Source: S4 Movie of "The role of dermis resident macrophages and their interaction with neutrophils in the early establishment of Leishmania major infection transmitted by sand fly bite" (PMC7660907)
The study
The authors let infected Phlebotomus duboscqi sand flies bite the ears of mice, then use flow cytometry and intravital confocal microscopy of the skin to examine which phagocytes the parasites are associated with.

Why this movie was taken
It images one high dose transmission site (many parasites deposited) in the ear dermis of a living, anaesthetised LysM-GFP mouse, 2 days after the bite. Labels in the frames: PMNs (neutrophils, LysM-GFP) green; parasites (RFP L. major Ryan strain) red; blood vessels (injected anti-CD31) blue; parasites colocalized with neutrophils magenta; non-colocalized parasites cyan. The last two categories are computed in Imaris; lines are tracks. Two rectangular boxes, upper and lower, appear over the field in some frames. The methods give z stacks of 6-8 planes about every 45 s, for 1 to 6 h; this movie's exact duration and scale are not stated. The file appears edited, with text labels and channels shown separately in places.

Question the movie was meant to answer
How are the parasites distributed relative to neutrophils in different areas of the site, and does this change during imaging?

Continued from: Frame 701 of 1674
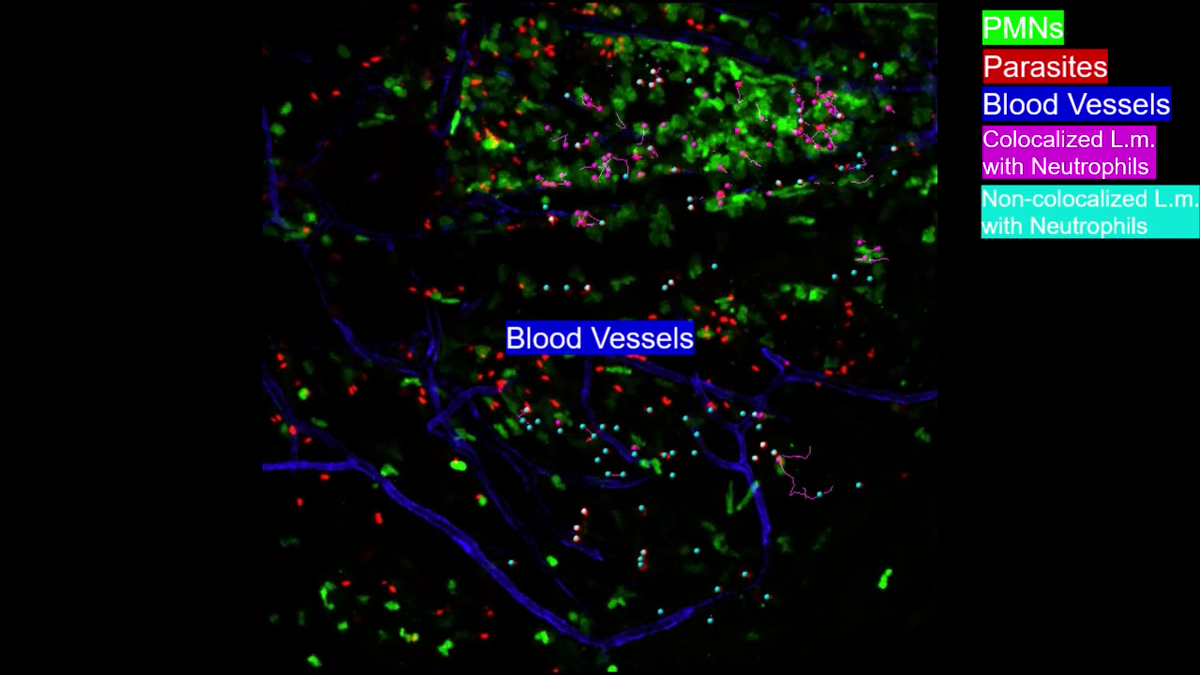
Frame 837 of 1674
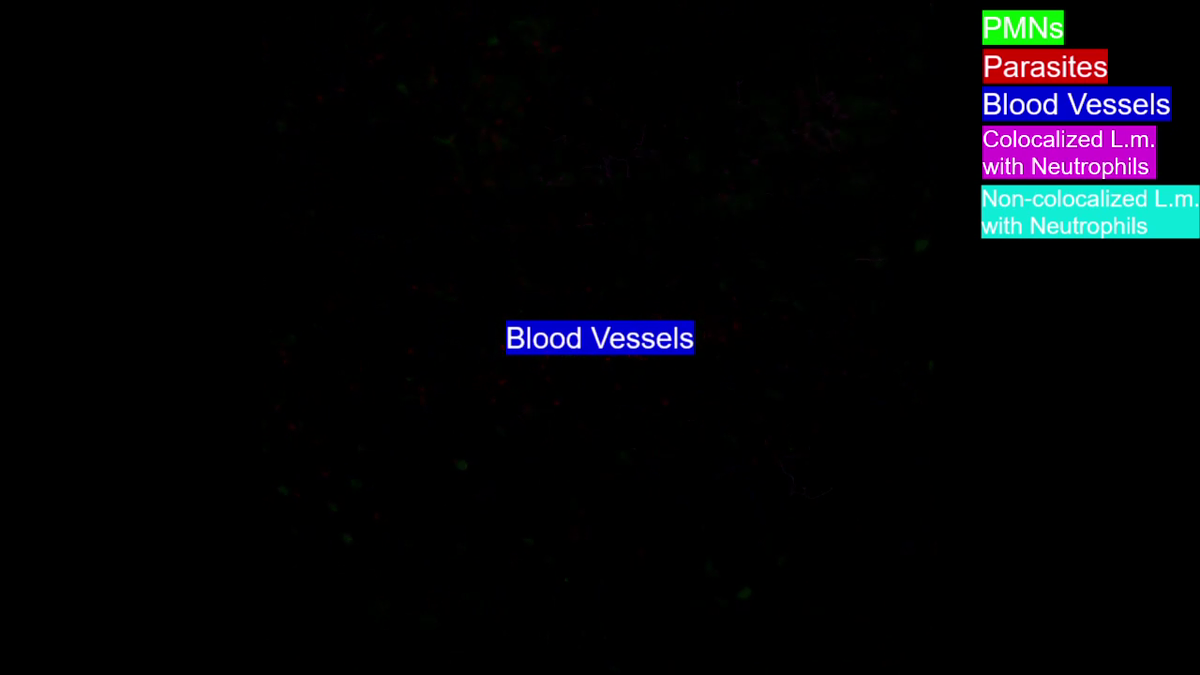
Over this replay, the measured neutrophil-parasite association loosens across Region 1. In its middle, LysM-GFP patches open into gaps, more parasites become classed as non-colocalized and about half of the marks disappear; the parasite-rich column keeps most of its parasites and passes from mostly colocalized to about half. Because the switch is uneven, neutrophils may be leaving, dying or releasing parasites, but falling GFP could also drop weak overlap below the classification threshold; no release is visible.

The GFP clump beside the thin vessel still surrounds colocalized parasites late in the run, supporting sustained contact or uptake. In the cluster below Region 1, GFP cells pass through and thin out without taking the parasites along. Beyond the vessel fork, the carrier neutrophil leaves the chain of fixed parasites with its own RFP cargo.

Region 2 stays mainly non-colocalized, so neutrophils are probably not the main hosts there. Its lower part loses marked parasites, fitting the earlier depth or signal loss. The darkness is another fade-out.

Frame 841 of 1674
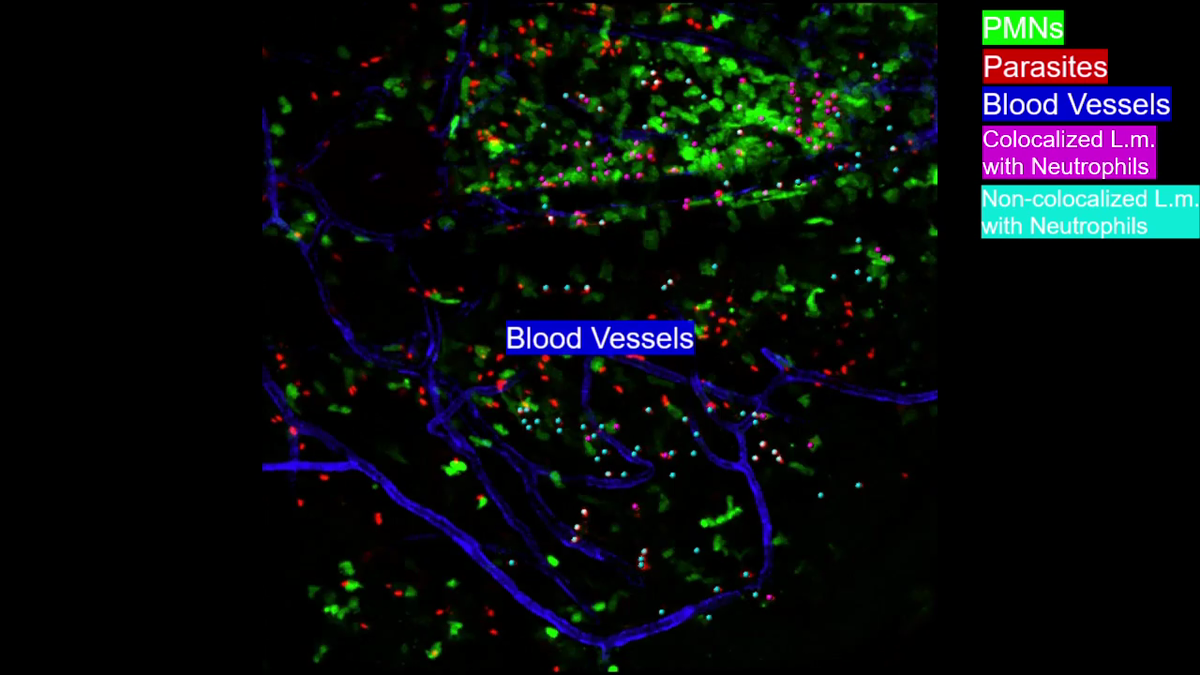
The infection site has not changed biologically; the movie appears to return to the start of the run, so the restored GFP and CD31 signals are not recruitment or vessel recovery. With the tracks removed, the starting hosts are easier to judge. Most classified parasites amid the Region 1 infiltrate count as colocalized, including some at the ends of elongated LysM-GFP cells along the thin vessel. A short row in the sparse strip beyond it and most of Region 2 count as non-colocalized.

The match is imperfect: several colocalized parasites in the Region 1 column and a few in Region 2 sit where little GFP is visible. They may touch neutrophils at another depth, or lie in dim LysM-GFP monocytes or macrophages, or the class may tolerate nearness. I therefore relied too heavily on this class as a sign of neutrophil uptake, although the regional contrast holds. Motion cannot be judged here.

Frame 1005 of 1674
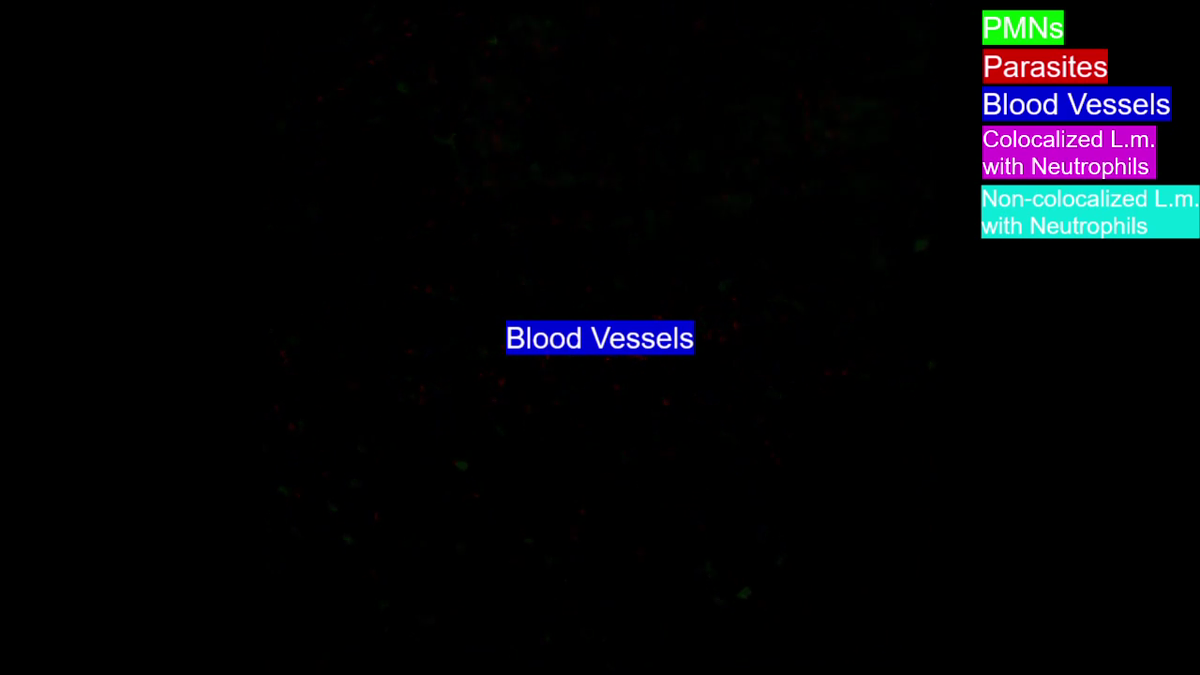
The neutrophils make brief, reversible contacts with parasites that stay where they are. In the sparse strip beyond the thin vessel, a bright LysM-GFP cell curls around a non-colocalized pair late in the run, and one parasite is classed as colocalized. Soon afterwards the bright cell is gone, and both parasites remain in place as non-colocalized. Bleaching cannot explain this brief gain. The neutrophil probably probed the pair, or crossed at another depth, without taking it away; the parasites may be shielded inside another host, and a dim GFP body that stays beside them could be one. Near the end both turn colocalized for a single step with no bright cell present, at a moment when many Region 1 marks also switch, so that change is probably classification jitter.

Along the thin vessel, some parasites switch from colocalized to non-colocalized without moving, and the same shift spreads through mid-Region 1 as GFP thins. Passing contact is a simple explanation for some of these switches. The clump beside the vessel keeps its overlap and the Region 1 column keeps about half of its marks colocalized, so longer associations coexist with brief ones. Region 2 remains mainly non-colocalized, and the final darkness is another fade-out.

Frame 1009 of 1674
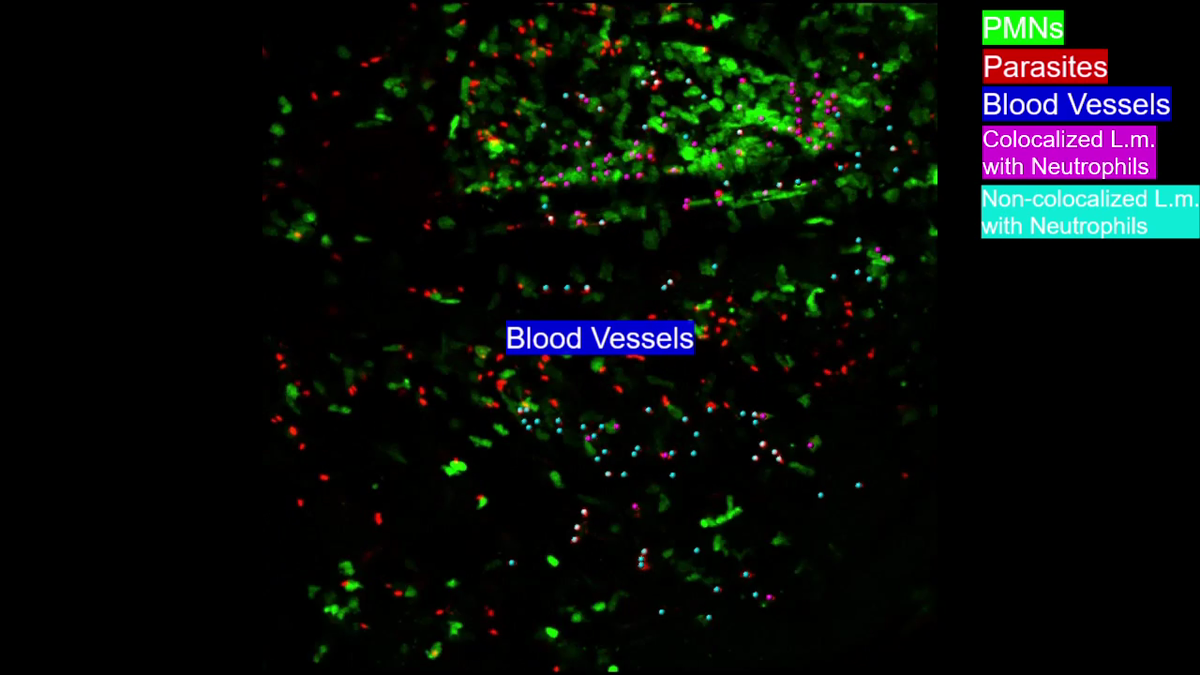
The infection site shows no new biology. The movie appears to return to the start of the run with the CD31 channel hidden, so the missing vessels are not a vascular change, and the bright GFP is not new recruitment.

Without the vessel signal, the LysM-GFP cells along the thin vessel still form narrow, parallel streaks with colocalized parasites at their ends and sides. The cells themselves are therefore stretched, probably crawling along the vessel wall or matrix, or squeezed inside the lumen. Thicker, irregular cells fill the Region 1 focus.

In the strip beyond this vessel, the dim, blunt GFP cells may be neutrophils at another depth or LysM-dim monocytes or macrophages. The short row of parasites among them is still classed as non-colocalized. Its marks lie along the border of the classified area, which exaggerates their alignment, but the RFP parasites continue the row beyond that border, so a tissue structure may hold or align them. Region 2 again starts mainly non-colocalized.

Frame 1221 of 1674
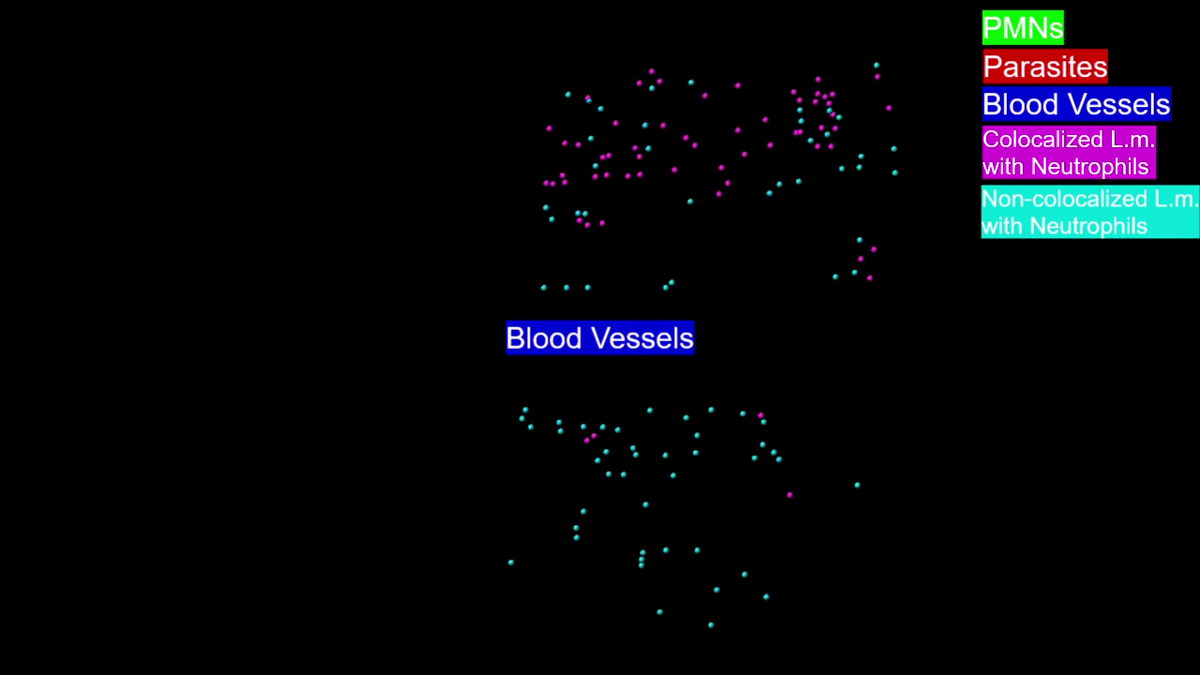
The neutrophils stay in flux around parasites that largely hold position. After the preceding replay reached its end, the run apparently restarts with only the classification spots, so the hosts have not been cleared. Most Region 1 parasites again count as colocalized, and most in Region 2 do not.

Some parasites in the Region 1 column become non-colocalized early in the run, while LysM-GFP is still strong; in the preceding replay, much of the column was colocalized again by mid-run. That loss and regain fits neutrophils turning over around fixed parasites better than bleaching, although depth jitter or flicker at the threshold could contribute. The column's lasting association, noted earlier, may therefore be partly a series of repeated contacts.

In Region 2, the colocalized parasite on the long track moves in small, continuous steps onto the chain of fixed parasites, members of which turn colocalized in turn and revert, and then moves off. The raw replays showed a GFP cell carrying it, so this is a motile neutrophil with cargo rather than contact jumping between fixed parasites.

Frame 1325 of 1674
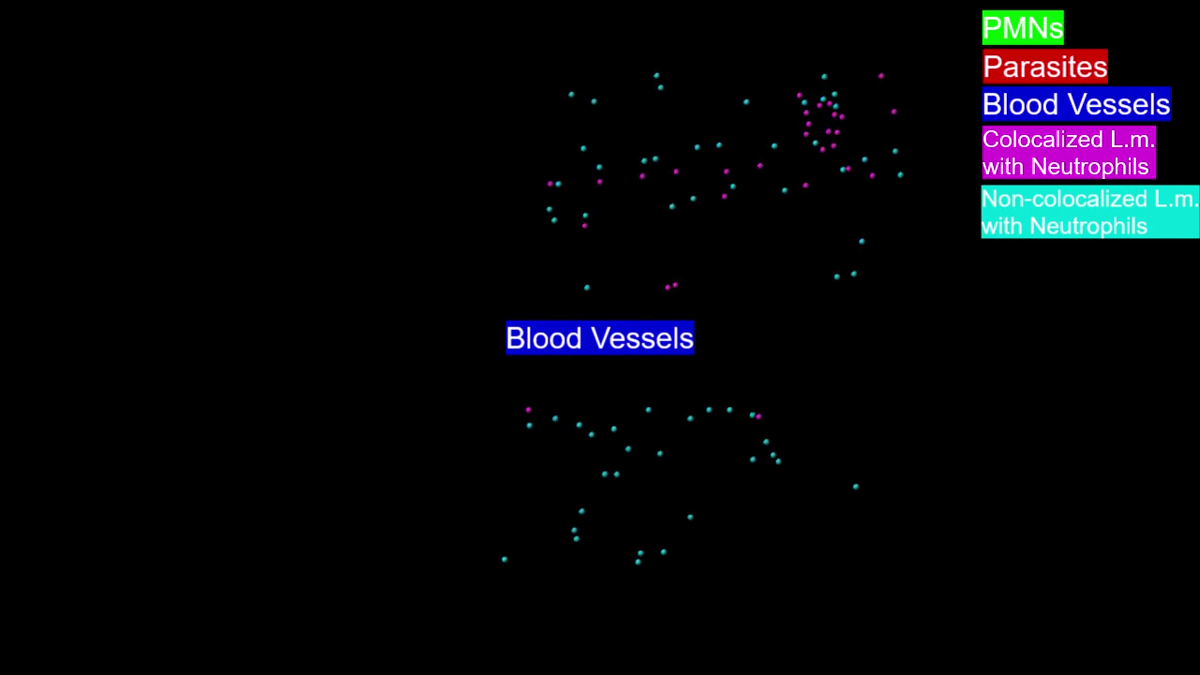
Neutrophils keep visiting parasites in passing, and the classified parasite population shrinks. In Region 2, several stationary parasites near the vessel network become colocalized one after another, then revert without moving, as if one or more neutrophils brushed past. The carrier neutrophil's parasite moves on along the long track and is lost from view. In the sparse strip, the nearest row member and later one of the pair are colocalized briefly. At the interval's end both of the pair turn colocalized for one step; the Region 1 count jumps at the same moment, so this is probably a classification or motion flicker rather than a new visit.

In mid-Region 1, parasites switch to non-colocalized and about half of the marks disappear. Carriage out of depth or killing by neutrophils is possible, but largely neutrophil-free Region 2 also loses about two fifths of its marks, especially lower down, favouring focus drift or fading RFP as a shared cause. The Region 1 column keeps most of its parasites and, by the end, about half of them are colocalized, consistent with repeated contact at a lasting focus.

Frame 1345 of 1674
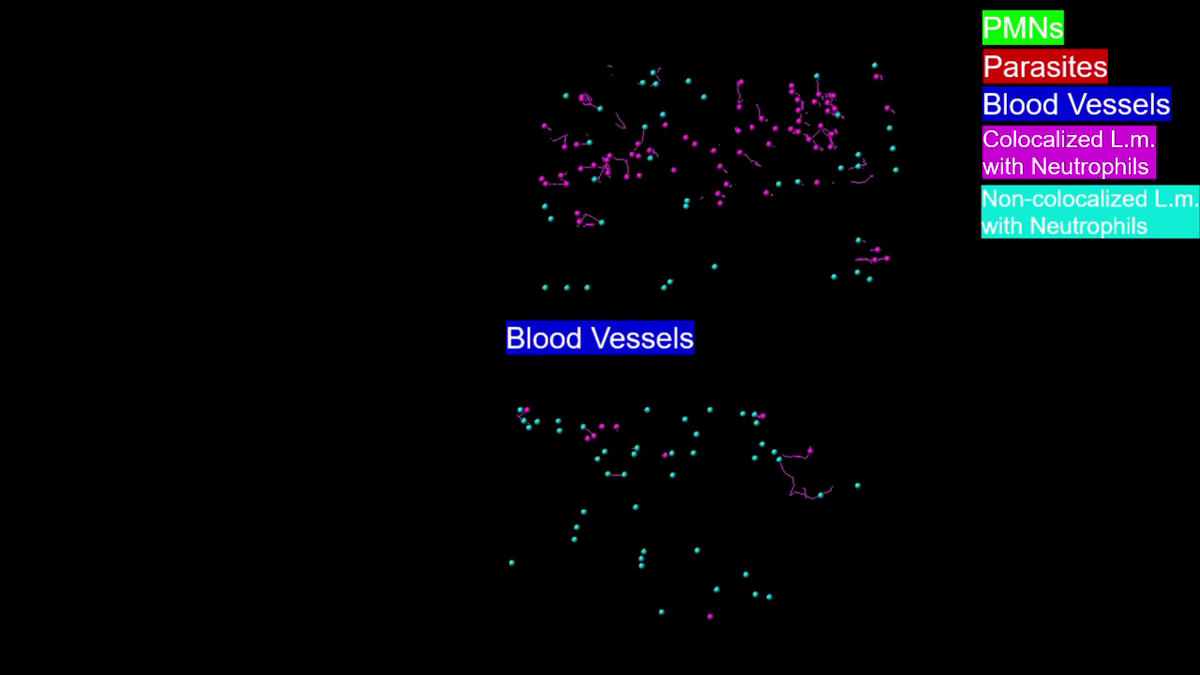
Neutrophil contact with the parasites appears patchy and changeable to the end of the run. In the sparse strip, the pair that had both turned colocalized revert at once while holding position, and Region 1's count falls back with them, so that shared gain was probably flicker. A few fixed parasites in Region 2 gain colocalization just before the end, but with GFP so dim and the spots fading out, such single changes are weak evidence of new contact. The restart with tracks restores the mostly colocalized Region 1; that is not renewed uptake.

With cells hidden, the tracks appear only in the colocalized class's display style, so immobility of the other parasites has to be judged from the parasite-only replay. Short, tangled paths in Region 1 fit local shuffling of neutrophil-borne parasites, or tracking that jumps between fixed neighbours as contacts switch. Region 2's long, winding path records the parasite that a motile neutrophil carried in the raw replays, though linking could have lengthened its far end.

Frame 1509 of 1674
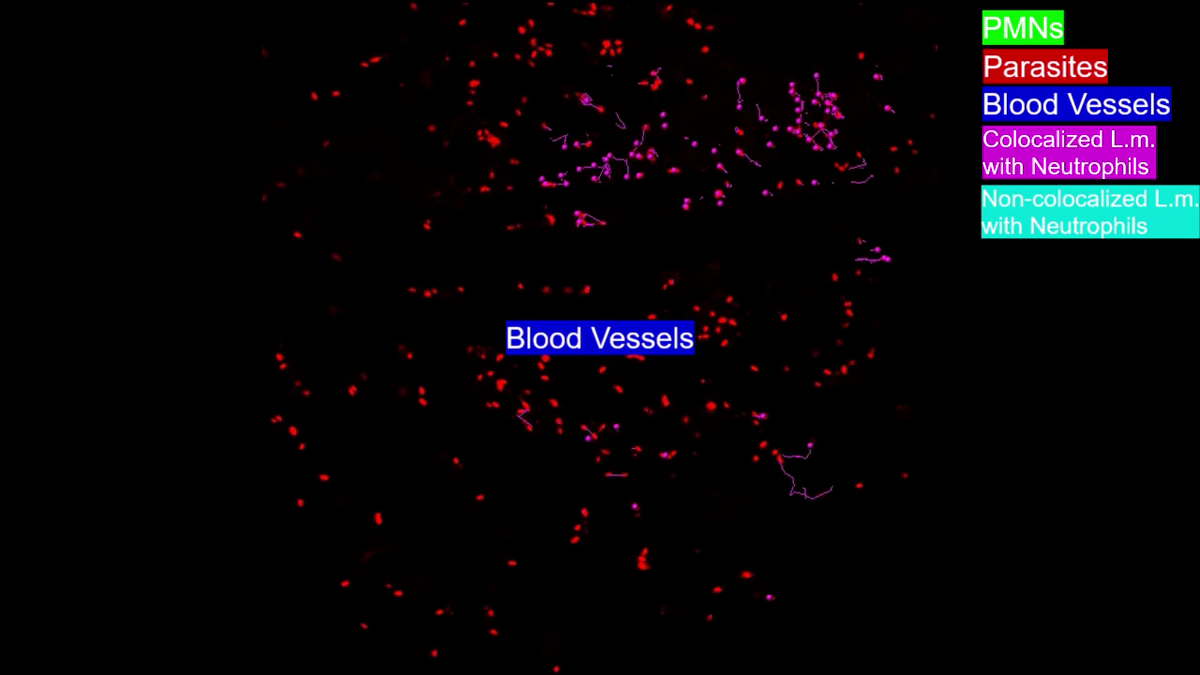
Neutrophil contacts again pass over parasites that stay put. In the sparse strip's row, the member nearest the pair becomes colocalized in the first half of the run, then reverts in place; one of the pair does so later. A small group at the edge of Region 1 facing this strip turns mostly non-colocalized late, whereas the column loses its colocalization, largely regains it by mid-run, and ends about half colocalized. Contacts renewed there fit a lasting focus better than uniform bleaching.

The long Region 2 path shows real transport: early in the run a colocalized mark travels along it over the chain of fixed parasites and away. The dim non-colocalized parasite ahead of it loses its mark before the traveller arrives, so it was not picked up in view. The traveller's mark then vanishes, reappears briefly farther along and is lost, which fits a neutrophil moving in and out of the imaged depth.

The run then restarts with RFP and only the colocalized class; non-colocalized parasites are hidden, not converted. Most parasites beyond Region 1 are unmarked, though many were never classified.

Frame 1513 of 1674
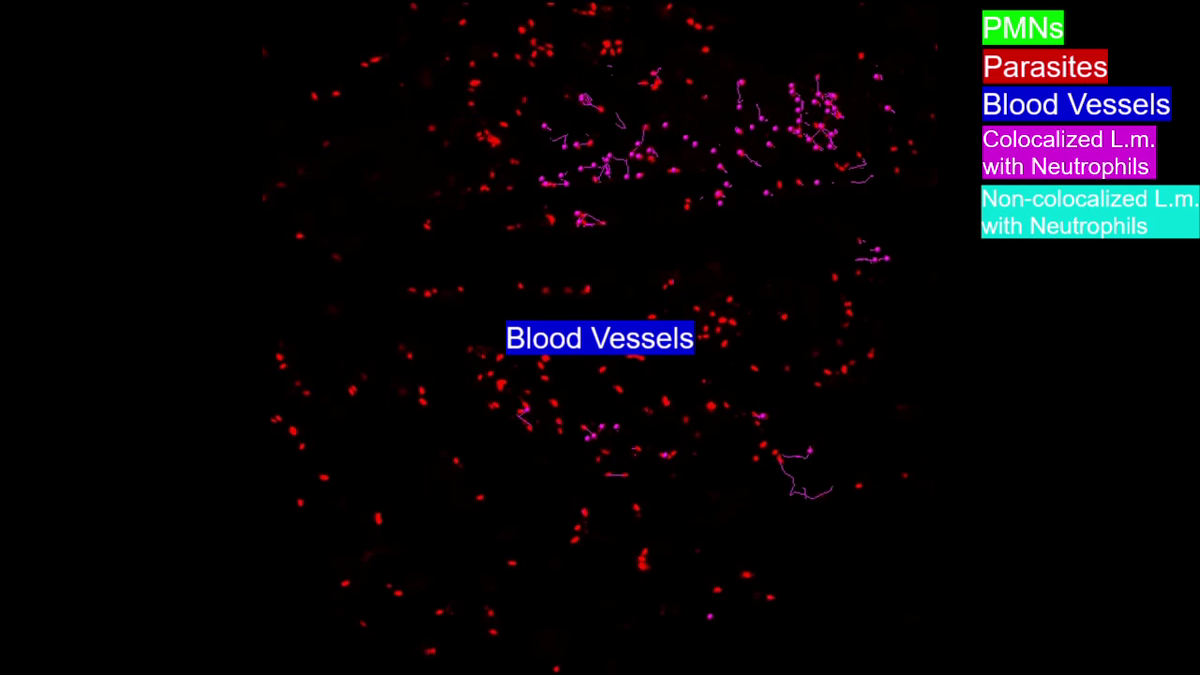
Neutrophil contact is being exchanged locally while the parasites stay where they are. Because RFP remains visible when a parasite leaves the colocalized class, each loss can be checked. A close pair at the Region 1 edge facing the sparse strip loses its marks together, yet both parasites remain in place. In Region 2, two stationary neighbours gain marks beside two already colocalized parasites, while two parasites lower down lose theirs without moving. Paired switching suggests that one neutrophil can overlap several parasites as it arrives or leaves, but LysM-GFP is hidden, and so short a change could also be threshold flicker or depth jitter.

One mark behaves differently. In the far part of Region 1 beyond the thin vessel, it separates from its neighbour and shifts along a straight track, which is possible carriage by a motile neutrophil, although a linking error could mimic it. The regional contrast is otherwise unchanged.

